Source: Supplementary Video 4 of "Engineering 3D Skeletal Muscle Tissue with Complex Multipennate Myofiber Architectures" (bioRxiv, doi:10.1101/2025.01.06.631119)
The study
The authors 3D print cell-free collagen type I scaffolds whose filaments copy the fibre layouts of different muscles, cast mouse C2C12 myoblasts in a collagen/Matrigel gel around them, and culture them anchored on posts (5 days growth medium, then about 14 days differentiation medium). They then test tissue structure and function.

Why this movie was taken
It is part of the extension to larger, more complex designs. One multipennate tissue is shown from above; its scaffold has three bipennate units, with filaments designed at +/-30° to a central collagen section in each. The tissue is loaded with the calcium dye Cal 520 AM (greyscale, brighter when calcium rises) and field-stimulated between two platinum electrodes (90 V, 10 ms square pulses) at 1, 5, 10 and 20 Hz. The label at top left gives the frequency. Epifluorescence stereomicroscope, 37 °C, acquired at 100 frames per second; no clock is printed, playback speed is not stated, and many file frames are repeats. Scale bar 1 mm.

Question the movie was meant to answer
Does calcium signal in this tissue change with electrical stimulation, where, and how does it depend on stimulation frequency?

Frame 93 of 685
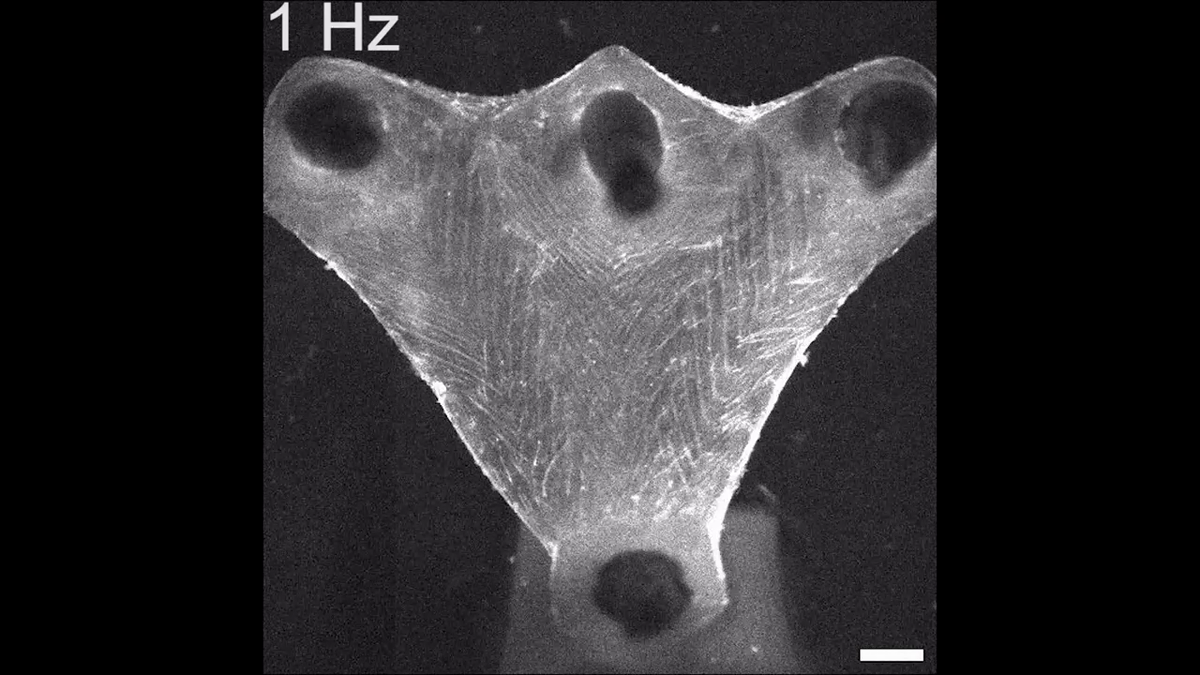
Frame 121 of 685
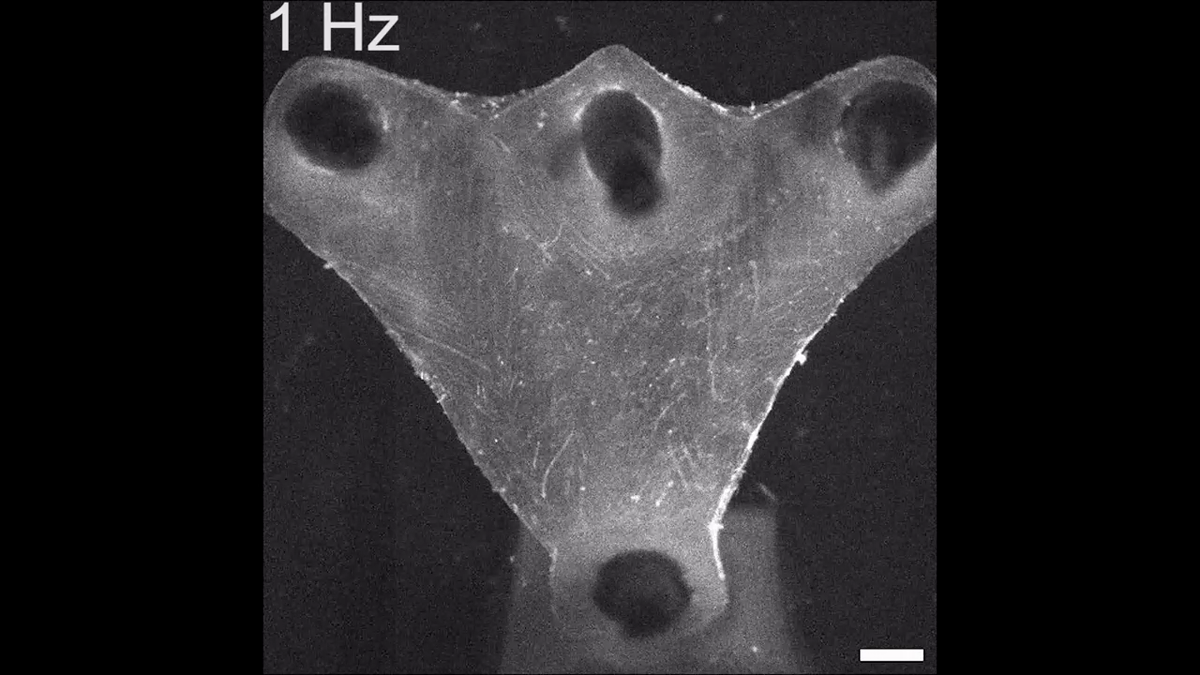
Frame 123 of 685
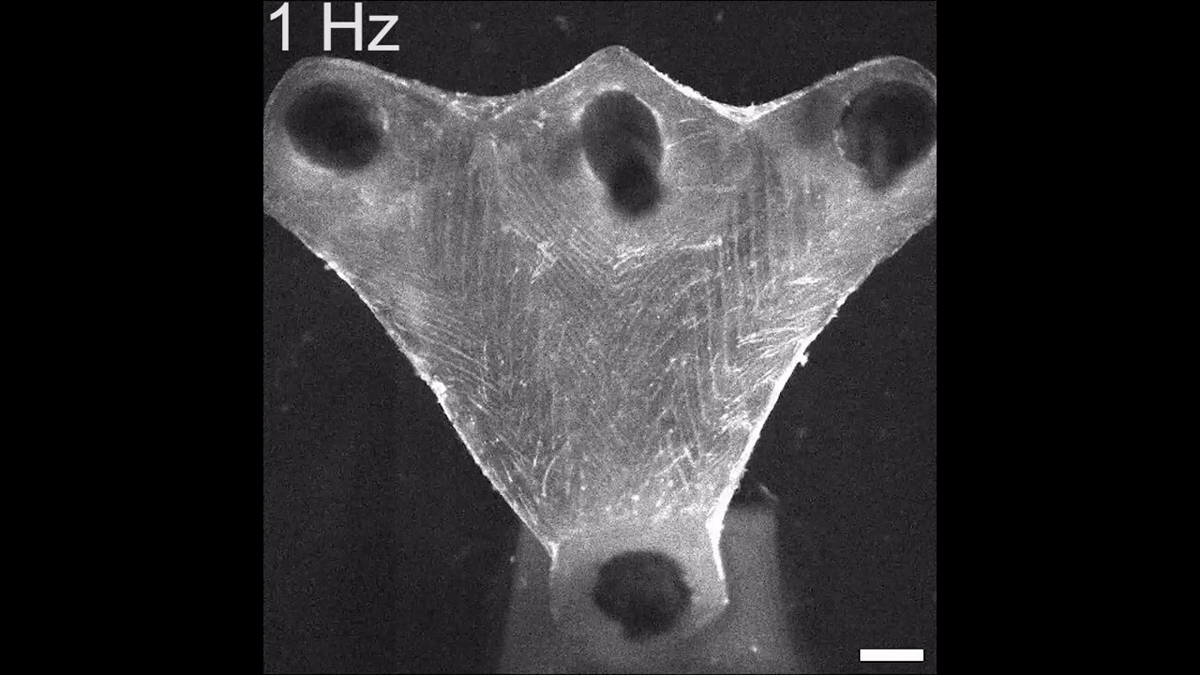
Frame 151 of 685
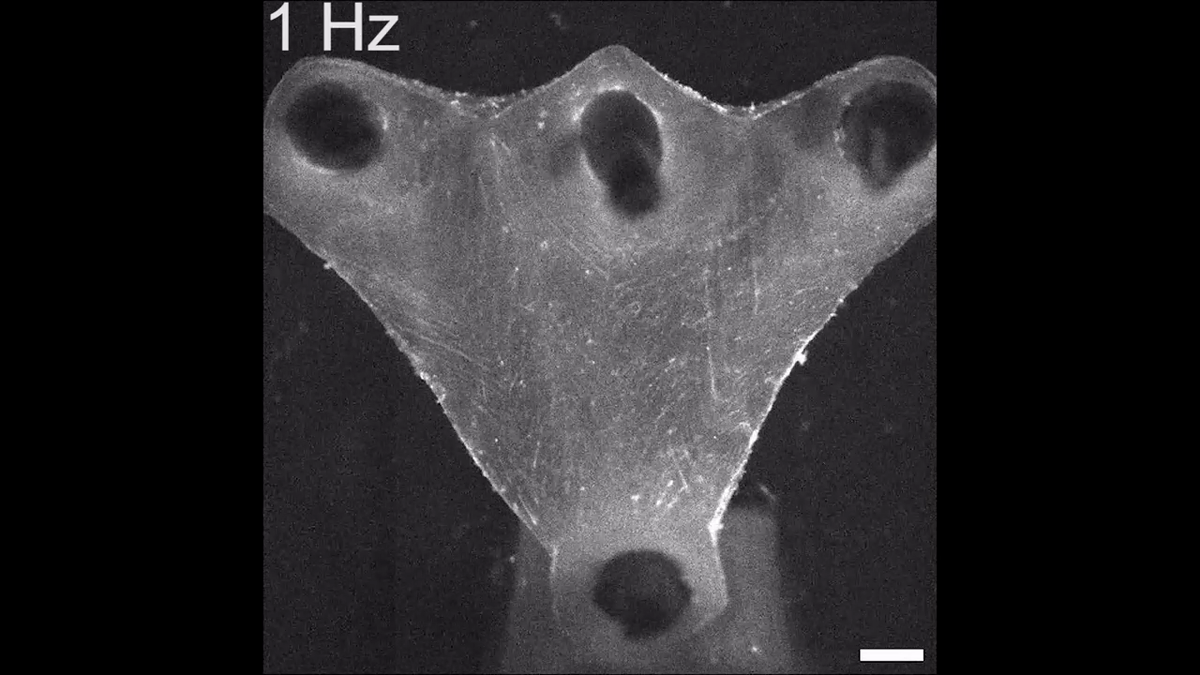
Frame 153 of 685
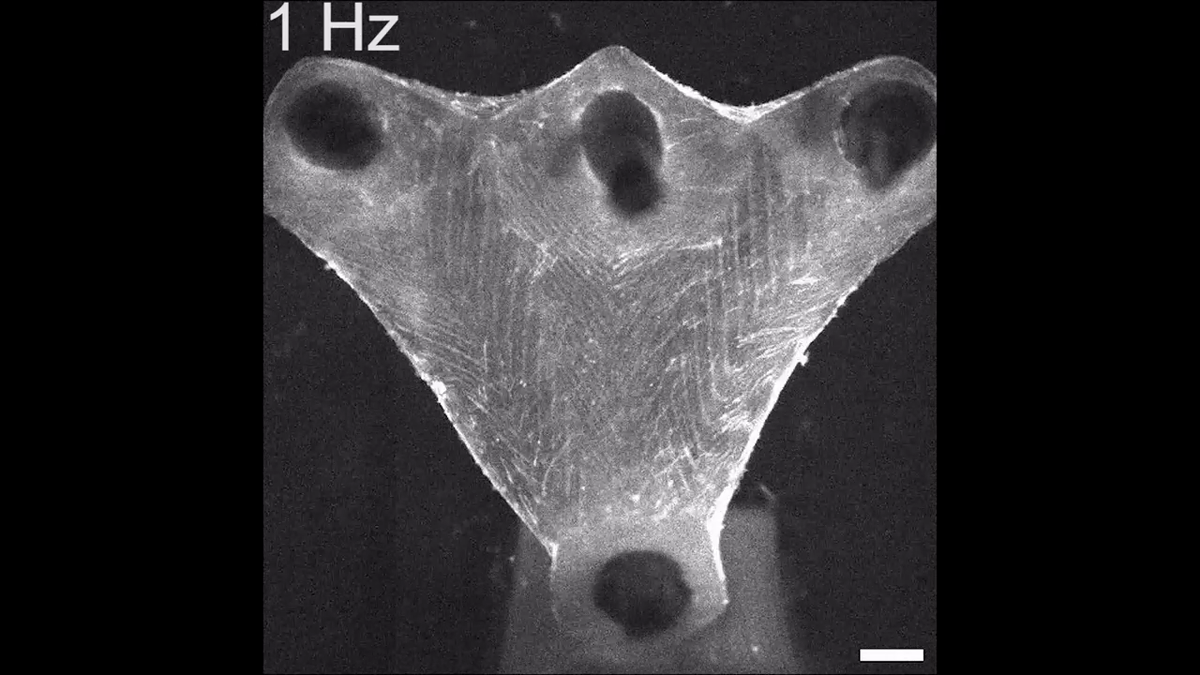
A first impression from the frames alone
A multi-fibre margin patch flashes as one unit without a tissue-wide pulse. Seen: many neighbouring oblique fibres brighten together at about 8-frame intervals between pulses, while the centre and opposite flank stay dark. The patch flashes more weakly in later 1 Hz cycles. Established: mature skeletal fibres are electrically isolated, whereas differentiating myoblasts and myotubes can express gap junctions. Inference: this patch may be electrically coupled, share branched syncytia, be coupled by stretch, or only look synchronous because the pulse reset every fibre at once. Steep neighbours later fire singly, so the synchrony is regional.

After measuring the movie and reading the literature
Muscle edge echoes each electric pulse three times
After 4 of 4 once-per-second pulses in one lab-grown muscle, a 3 mm strip along one edge flashed with calcium three more times in step, but the light was a diffuse glow without the visible surface fibres' pattern, so this movie does not show that separate neighbouring fibres are coupled.

Three things could not be tested: coupling, depth, and long unstimulated behaviour. The claims below are about timing and place.

The patch is real. In the 1 Hz section of this one tissue, pulses come every 30 file frames. After 4 of 4 pulses a strip about 3 mm long on the right margin flashes three more times, about 0.27 s apart, while the centre and background stay flat. The rise falls from about 29 to 11-15 grey levels over four cycles although the pulse response does not fall, and the first delay lengthens from 8 to 10 frames. Something tires that is neither dye nor focus.

The reader's picture of many oblique fibres is not supported. Those fibres stand out at the pulse and repeat from pulse to pulse, but the after-flash barely carries their pattern (slope 0.05-0.12 against 0.58 expected). The same test does recover resolved strands in a flashing bundle of Video 1 (slope 0.55 against 0.37). So the light here probably comes from deeper or margin-parallel myotubes. The opposite flank is not dark either: a thin left strip has its own slightly faster train.

The pulse sets the timing. The patch is quiet in two 0.6 s windows before the 10 and 20 Hz trains while a few single fibres flicker. Those windows are short and late, so earlier spontaneous beating is not excluded. Pulse-locked patterns are common in this movie (164 of 212 sites after removing decay), but only 54 of 208 sites hold their latency within 2 frames in all cycles, so most fibres are looser than the patch. Large after-flashing regions appear in 3 of 4 other movies and are nearly absent in the bipennate one. Fig. S1D,E already plots such bumps without comment.

Is the patch one unit? It rises within one 67 ms sample even at the third beat, and its sub-regions shift delay together. In Video 1 a sharply bounded bundle of joined, converging strands flashes as one at frames 163, 173 and 181, which looks like a branched syncytium. That is another tissue, and scattered light and selection weaken the case here. Gap junctions, branching, stretch and blurred long fibres remain open.

The paper says myotubes are mostly uncoupled and synchronise only under stimulation. Synchronised myotube groups are known from array cultures (PMC5095645; PMC6190753). I found no report of a pulse-timed local burst, but ten searches of open titles and abstracts are a limited check.

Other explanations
1. Branched syncytium or electrically coupled group (about 0.5; compatible with pulse reset). For: no smearing at beat 3, about 0.8 s after the pulse; sub-regions change delay together; in Video 1 a sharply bounded bundle of resolved strands, joined at a common top and converging below, flashes as one at frames 163, 173 and 181, which looks like one branched unit. Against: Video 1 is another tissue; scattered light makes neighbouring pixels share signal in Video 4. Gap junctions and branching cannot be separated.
2. Independent fibres with matched periods, reset by the pulse (about 0.3). For: after removing decay trends, 164 of 212 sites in this movie repeat their inter-pulse pattern across 4 pulses. Against: only 54 of 208 sites keep their latency of largest rise within 2 frames in all four cycles, median within-site SD 4.7 frames, much looser than the patch.
3. One or a few long margin-parallel myotubes blurred by depth (about 0.25; overlaps 1). For: elongated along the margin, smooth. Against: roughly 0.6 mm wide.
4. Stretch or rebound coupling (about 0.2). The margin moves about 0.3 px at pulses and at most about 0.15 px between, too small and slowly sampled to order.
5. Artefact (under 0.05): frames not frozen, background flat, amplitudes vary.

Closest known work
Nearest opened: PMC5095645 (passages): primary rat myotubes on electrode arrays fire concomitant spontaneous bursts, read as incomplete fusion, coupling or branching. Same: local groups of myotubes firing together. Differs: spontaneous, flat primary culture, sub-ms voltage.
PMC6190753 (opened, passages): primary muscle cultures synchronise across a whole chip after weeks. Same kind, spontaneous, flat.
PMC7411013 (opened, passages): C2C12 on soft gelatin with seemingly more concerted contractions, not analysed.
PMC5760720 (opened, passages): spontaneous and stimulated calcium in human bundles; no after-flash in passages read.
PMC3534077 (title and abstract only): C2C12 paced at 1 Hz.
Source preprint (opened in parts): plots after-bumps in other tissues without comment.
Left as new: a short, pulse-timed, tiring train confined to one local unit of a 3D C2C12 tissue.

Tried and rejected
Frozen frames. Frame 241 as a spontaneous flash: the centre rises too, so it is a pulse. Travelling wave: no lag resolved at 67 ms. Mechanical ringing: undecided. My first locking count (174 of 208) could include slow decay from the pulse; with decay removed it is 164 of 212, and the stricter latency count is 54 of 208. Inside the patch only 8 sites were scored and 6 locked, since delays shift between cycles. My earlier statement that no other movie has a compact three-beat patch was wrong: Video 1 has one. Even file frames are not in the decoded set. Texture of the steep single fibres repeats only weakly (r 0.40), so the Video 1 bundle is the better control. Train onset at 20 Hz differs between movies (557-565), so resting windows differ in length.

